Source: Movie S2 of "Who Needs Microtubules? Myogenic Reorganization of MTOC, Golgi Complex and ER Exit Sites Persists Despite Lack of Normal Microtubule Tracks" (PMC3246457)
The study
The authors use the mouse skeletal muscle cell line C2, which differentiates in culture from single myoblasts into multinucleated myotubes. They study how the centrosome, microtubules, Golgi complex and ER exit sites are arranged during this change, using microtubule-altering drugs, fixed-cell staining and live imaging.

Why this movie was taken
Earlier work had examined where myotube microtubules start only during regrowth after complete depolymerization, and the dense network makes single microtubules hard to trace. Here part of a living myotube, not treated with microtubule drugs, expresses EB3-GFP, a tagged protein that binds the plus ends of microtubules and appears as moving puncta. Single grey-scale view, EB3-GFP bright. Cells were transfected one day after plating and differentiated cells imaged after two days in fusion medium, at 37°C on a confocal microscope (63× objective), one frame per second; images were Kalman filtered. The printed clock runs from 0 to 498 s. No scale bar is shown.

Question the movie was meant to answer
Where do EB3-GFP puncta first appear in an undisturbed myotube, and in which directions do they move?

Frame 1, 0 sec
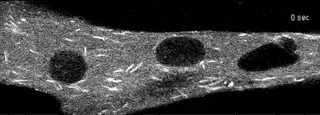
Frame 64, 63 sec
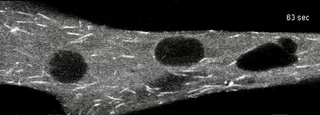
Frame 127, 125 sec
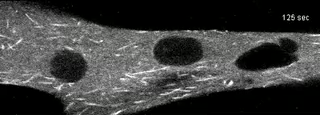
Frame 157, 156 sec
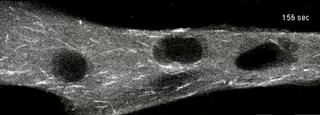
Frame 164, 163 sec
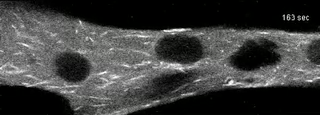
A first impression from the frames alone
Neighbouring cytoplasmic lanes carry opposite plus-end bias. From the tracked counts in the summary: below the middle nucleus 138 ends head for the broad end and 38 for the narrow end, whereas along the upper margin by the tapered nucleus 28 head for the broad end and 73 for the narrow end. Established: other work on myotubes describes antiparallel microtubule arrays. Inference: mixed polarity here may be sorted into lanes by nuclei and the cortex, instead of intermingled evenly. Such lanes would give motors local one-way routes inside a mixed array.

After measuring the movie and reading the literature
One myotube edge grows microtubules the other way
In one living mouse muscle cell, growing microtubule tips along one stretch of the upper edge ran mostly toward the narrow end for eight minutes while those on the opposite side ran mostly toward the broad end, but neither of two other muscle cells checked showed such a split.

The claim needs several myotubes, a marker for nucleating sites and a cargo readout. None is available for this cell, and neither other untreated myotube repeats the pattern. What remains is a solid observation in one cell.

In a muscle cell without a centrosome, which way microtubules point decides where motors can carry cargo. The first reader said two parts of this myotube have opposite preferences. They do. Below the middle nucleus 165 tips headed for the broad end and 48 for the narrow end; along the upper margin beside the dark tapered hole the numbers were 12 and 52. At the same position along the tube they were 70:31 below the hole and 12:52 above it, beyond all 5,000 block-wise shuffles. Sign held in ten of ten 50-second blocks for the two named regions, but in seven of ten below the hole. Mirrored and reversed copies flipped every box, and a tracker-free map agreed. A second tracker-free score supported the upper side but was mixed on the lower.

The reader's refutation test was reuse of few microtubules. Counting each route once leaves 67:36 and 11:25. Reuse inflates the effect without abolishing it, and makes the raw p values too small.

'Lanes' overstates it. Most of the cell grows toward the broad end; one cortical strip is the exception, and that strip changes sign near the middle nucleus. The tapered body is much darker than the nuclei, so probably a vacuole.

The likeliest explanation is guided regrowth along stable bundles, with sense set by nucleating sites. Divergence from nuclei or other sources fits nearly as well. Sorting by nuclei or cortex is untested. Movie S3, with three nuclei between its two sides, showed weak, mostly same-way, changing bias; Movie S6 was sparse and one-way. The tracker did recover the known outward pattern in the myoblast, 84-91% beyond 20 px.

The paper reports no concerted movement, crossing paths and repeated trajectories, probably along stationary bundles; Figures 9 and 10 show no direction map. Related work shows aligned growth and antiparallel zippering, repeated tracks in fibres and like-polarity bundles in dendrites. I found no map of opposite territories in a myotube in the passages read. It is a new case of a known kind, in one cell.

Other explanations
1. Divergence from local sources, without bundles. FOR: the outer upper strip shifts along the tube (narrow-ward fraction 0.06, 0.21, 0.34, 0.39, 0.70, 0.81, 0.81, 0.79 in 40 px bins) and the lower strip weakens near the right edge (0.26, 0.46), near another nucleus; the paper shows nuclear nucleation. AGAINST: upper narrow-ward tracks start 20-140 px right of the nucleus centre, not only at its rim, though fragments blur this. About 30%; overlaps with the leading explanation and cannot be separated from it here.
2. Few microtubules reused, as sole cause. FOR: counts fall to 67:36 and 11:25. AGAINST: the difference remains. About 7%.
3. Active sorting into lanes by nuclei and cortex (first reader). FOR: a hole and a nucleus lie between the two sides. AGAINST: the lower side is only about 77:23, the upper margin itself changes sign, and S3 with three large nuclei lacks it. Untested; about 6%.
4. Drift, tracking, codec or Kalman artefact: excluded by speed, mirroring, reversal and tracker-free map. Under 2%.
5. Focal plane: opposite-going tips at another depth would be missed. Cannot be excluded for the cell as a whole.

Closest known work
Nearest: PMC3246457 (source; passages opened): same movie, repeated trajectories on stationary bundles, no concerted movement. Left as new: a position-resolved bias, opposite on two sides of one cell.
PMC4423121 (passages opened): differentiating C2C12 EB3 tracks align with the long axis, guided growth suggested, oMAP4 prefers zippering antiparallel microtubules. Passages read colour tracks by axis angle, not by sense at each lateral position.
PMC6759837 (passages opened): adult mouse fibres, kymograph of repeated growth from a common origin along one line in a stable network. Same one-way reuse, at single-track scale.
PMC5746200 (passages opened): neuronal dendrites bundle like-polarity microtubules that locally bias transport. Same idea, other cell type and method.
PMC7349303 (passages opened; review): antiparallel microtubules from neighbouring nuclei slide to spread nuclei.
PMC5640514 (one passage opened): nuclear-envelope nucleation, EB1 comet angles along the myotube axis.
PMC1971230 (one passage opened): EB3 needed for the aligned array.
Not readable here: the EB1 work the source cites for unconcerted movement (its reference 51).

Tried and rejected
Drift or the 150-180 s jump as cause: too small or brief, bias present before and after. Tracker handedness: mirrored and reversed movies flip. Pure axial gradient: not sufficient, from the same-position comparison and cross-validated model. Few reused microtubules as sole cause: reduced, not abolished. Kymograph-FFT as a second tracker-free test: gave mixed signs on the lower side and does not support that half. S3: first settings were too slow for its comets; retuned tracker kept only 105 tracks (upper thirds 2:1, 8:8, 6:4; lower outer thirds 6:0, 12:1, 10:8); correlation and FFT also gave no stable opposite sides. This is weak negative evidence because S3 is dense, with about two seconds per frame and no sensitivity control of its own. S6: too few tracks. Cargo direction: cannot be tested.

